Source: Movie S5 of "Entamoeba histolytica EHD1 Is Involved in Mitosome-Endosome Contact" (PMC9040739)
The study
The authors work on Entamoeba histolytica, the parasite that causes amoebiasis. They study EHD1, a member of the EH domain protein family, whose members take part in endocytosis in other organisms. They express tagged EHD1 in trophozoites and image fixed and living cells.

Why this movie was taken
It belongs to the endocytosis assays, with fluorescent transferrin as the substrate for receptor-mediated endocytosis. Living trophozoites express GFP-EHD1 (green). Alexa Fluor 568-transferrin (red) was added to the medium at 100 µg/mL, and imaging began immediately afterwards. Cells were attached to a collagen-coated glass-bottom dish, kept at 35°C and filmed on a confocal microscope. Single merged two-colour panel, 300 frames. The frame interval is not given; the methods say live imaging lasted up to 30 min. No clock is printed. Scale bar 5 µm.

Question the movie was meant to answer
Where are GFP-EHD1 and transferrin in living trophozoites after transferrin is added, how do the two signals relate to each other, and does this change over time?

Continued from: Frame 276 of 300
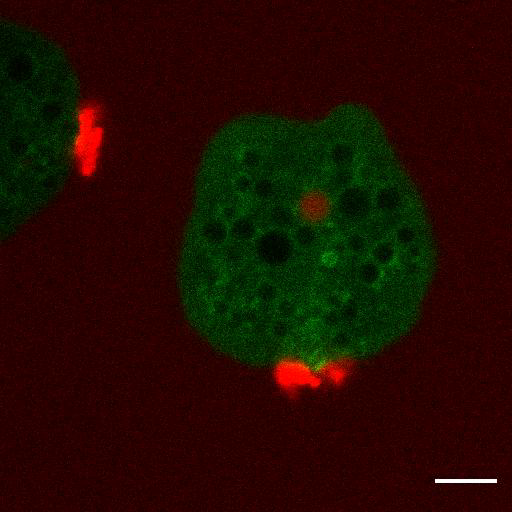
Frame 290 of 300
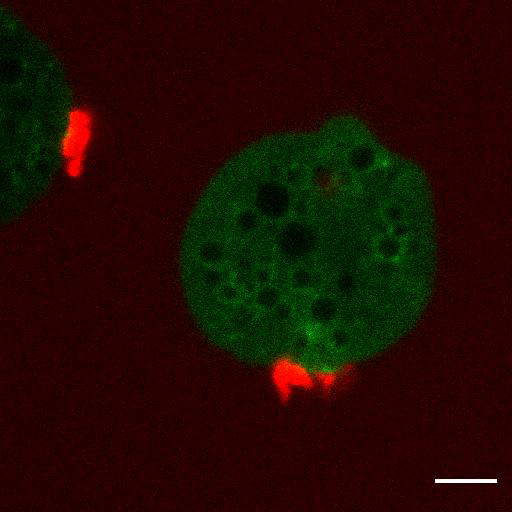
The lower trophozoite brings its small EHD1 ring together with the transferrin-loaded vacuole. The gap between their centres closes from about 4.5 µm to about 2 µm by frame 285, mainly through the ring's own movement, and the ring collapses into a patch as it arrives. By frame 290 only faint, irregular transferrin remains there, partly overlapping EHD1. Docking, fusion or tubular cargo exit would fit this second pairing, repeating that of frames 148–159. But the vacuole starts fading before contact, so loss of focus is at least as likely and no transfer is shown. EHD1 also gathers in patches around transferrin-free vacuoles on the flank.

At the surface, the membrane between the transferrin clumps broadens into a bulge with EHD1 overlap along its face, and a bright EHD1 patch reforms about 3 µm inside. Nothing separates inward.

The cell absorbs its lobes and rounds up by frame 288; a new vacuole-free bleb then emerges opposite the contact. The upper cell withdraws, still carrying its aggregate, and EHD1 overlap along the inner face rises again until by frame 290 it outshines the cytoplasm. The aggregate's extent in the plane hardly changes meanwhile, so recruitment there is probably resuming.

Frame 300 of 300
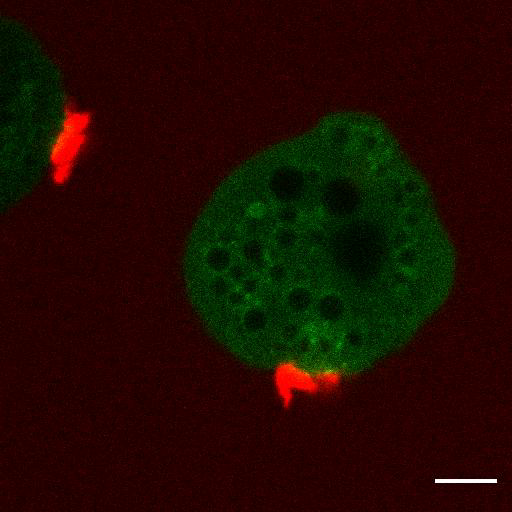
The lower trophozoite ends the movie with EHD1 still anchored at its transferrin contact. The membrane bulge between the clumps flattens as they close into one mass by about frame 295. Overlap along the inner face roughly doubles as the clumps meet, and the EHD1 patch behind spreads into several patches among small vacuoles. Nothing separates inward.

Deeper inside, the last faint transferrin fades by frame 300 without visible transfer to EHD1-positive membrane, so its fate remains unknown. By frame 298 a disc of EHD1 about 1.5 µm wide appears, filled rather than ringed; it is probably the cap of a coated vacuole cut tangentially. The bleb broadens into a lobe, and vacuoles enter it by frame 295, again fitting cytoplasmic inflow. The upper cell keeps its aggregate, with thin EHD1 overlap brighter than its cytoplasm.

Overall, EHD1 persists beneath attached transferrin in both cells and visits selected vacuoles, only some of them loaded. Its brightest coats sit on vacuoles with transferrin at or below the medium's level, while most concentrated vacuoles are nearly bare. That fits endosomal membrane remodelling, perhaps at a stage before cargo is concentrated, but this movie does not trace cargo from surface to vacuole.

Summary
*Entamoeba* trophozoites take up medium and bound cargo into a shifting vacuole population, and here EHD1 joins only some of those membranes. Frames are the only clock, since the interval is not given. The medium's own transferrin signal rises by about 60% to mid-movie and falls back, so vacuole loads are judged against it. Transferrin is already concentrated in a vacuole at frame 1, while aggregates, probably adherent, stay outside. In the lower cell, GFP-EHD1 forms patches and small rims beneath one aggregate, is a column by frame 72 and a compact focus by frame 175, and persists to frame 300. An apparent cup there (frames 103–116) reopens by frame 126, and no cargo vesicle is seen to separate. The upper cell gains EHD1 at its own aggregate from about frame 184, strongest near frames 203–207. Deeper inside, EHD1 coats some transferrin-containing vacuoles (frames 23, 178–184, 223–226), bypasses others, and rims many without detectable transferrin. A cup-like pair of arms opposite the contact closes at frames 256–261 without visible EHD1. Vacuole-free blebs, probably pressure-driven, repeatedly erupt, often opposite the lower contact, then fill with vacuole-bearing cytoplasm. Loaded vacuoles fade mostly as they leave focus.

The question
The movie answers partly. GFP-EHD1 is largely diffuse, with patches and rims on selected vacuoles and a persistent zone beneath surface transferrin. The signals overlap as a strip along the aggregate's inner face. In the lower cell this strip is absent at frame 23, covers about 2 µm² by frames 89–116, falls to about 0.6 µm² by frame 276 and partly recovers by frame 300. At its height GFP-EHD1 there is about twice as bright as the cytoplasm, and the aggregate's outer face shows almost none, so this is real enrichment even if optical blur widens it. On vacuoles, the brightest rims surround transferrin at about half the medium's level (frames 178–184) or close to it (frame 224). Vacuoles with two to three times the medium's level mostly lack a distinct rim (frames 63, 136, 276); frame 23 is the exception. This would fit a coat on young endosomes that is lost as cargo concentrates. In the study's companion transferrin movie a cup closes bare, its medium-filled endosome acquires an EHD1 coat several frames later, and more concentrated neighbours are uncoated. Here no vacuole is followed through that sequence. A single optical section cannot separate coat loss from focal drift, and transfer of transferrin through EHD1 membranes is not shown.

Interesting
1. EHD1 stays focused under aggregates that are not seen to enter, in both cells, often with blebs opposite in the lower one. This could be stalled endocytosis or a rear-like membrane-recycling zone. The focus is clear; its function is uncertain. Test with inert beads versus transferrin-coated beads, a surface-quench assay, and actin and membrane markers in three dimensions.

2. An EHD1 strip lies on one side of irregular vacuoles with little transferrin (frames 1–5, 105–138 and 242–260), and the later two lengthen as the vacuole elongates. The lumens of the later two hold far less transferrin than the medium, so they are unlikely to be fresh gulps. It may mark flattening or tubulation. Confidence is moderate, because it recurs but focus varies. Test with fast volumetric imaging, correlative electron microscopy and an ATPase-deficient EHD1 mutant.

3. A small EHD1 ring meets a loaded vacuole twice, then becomes a patch (frames 144–159 and 276–290). The first pair moves together, suggesting tethering; fusion or cargo exit is possible. Confidence is low, as both vacuoles faded. Test with a membrane marker and photoactivated cargo to detect content transfer, with and without EHD1 knockdown.

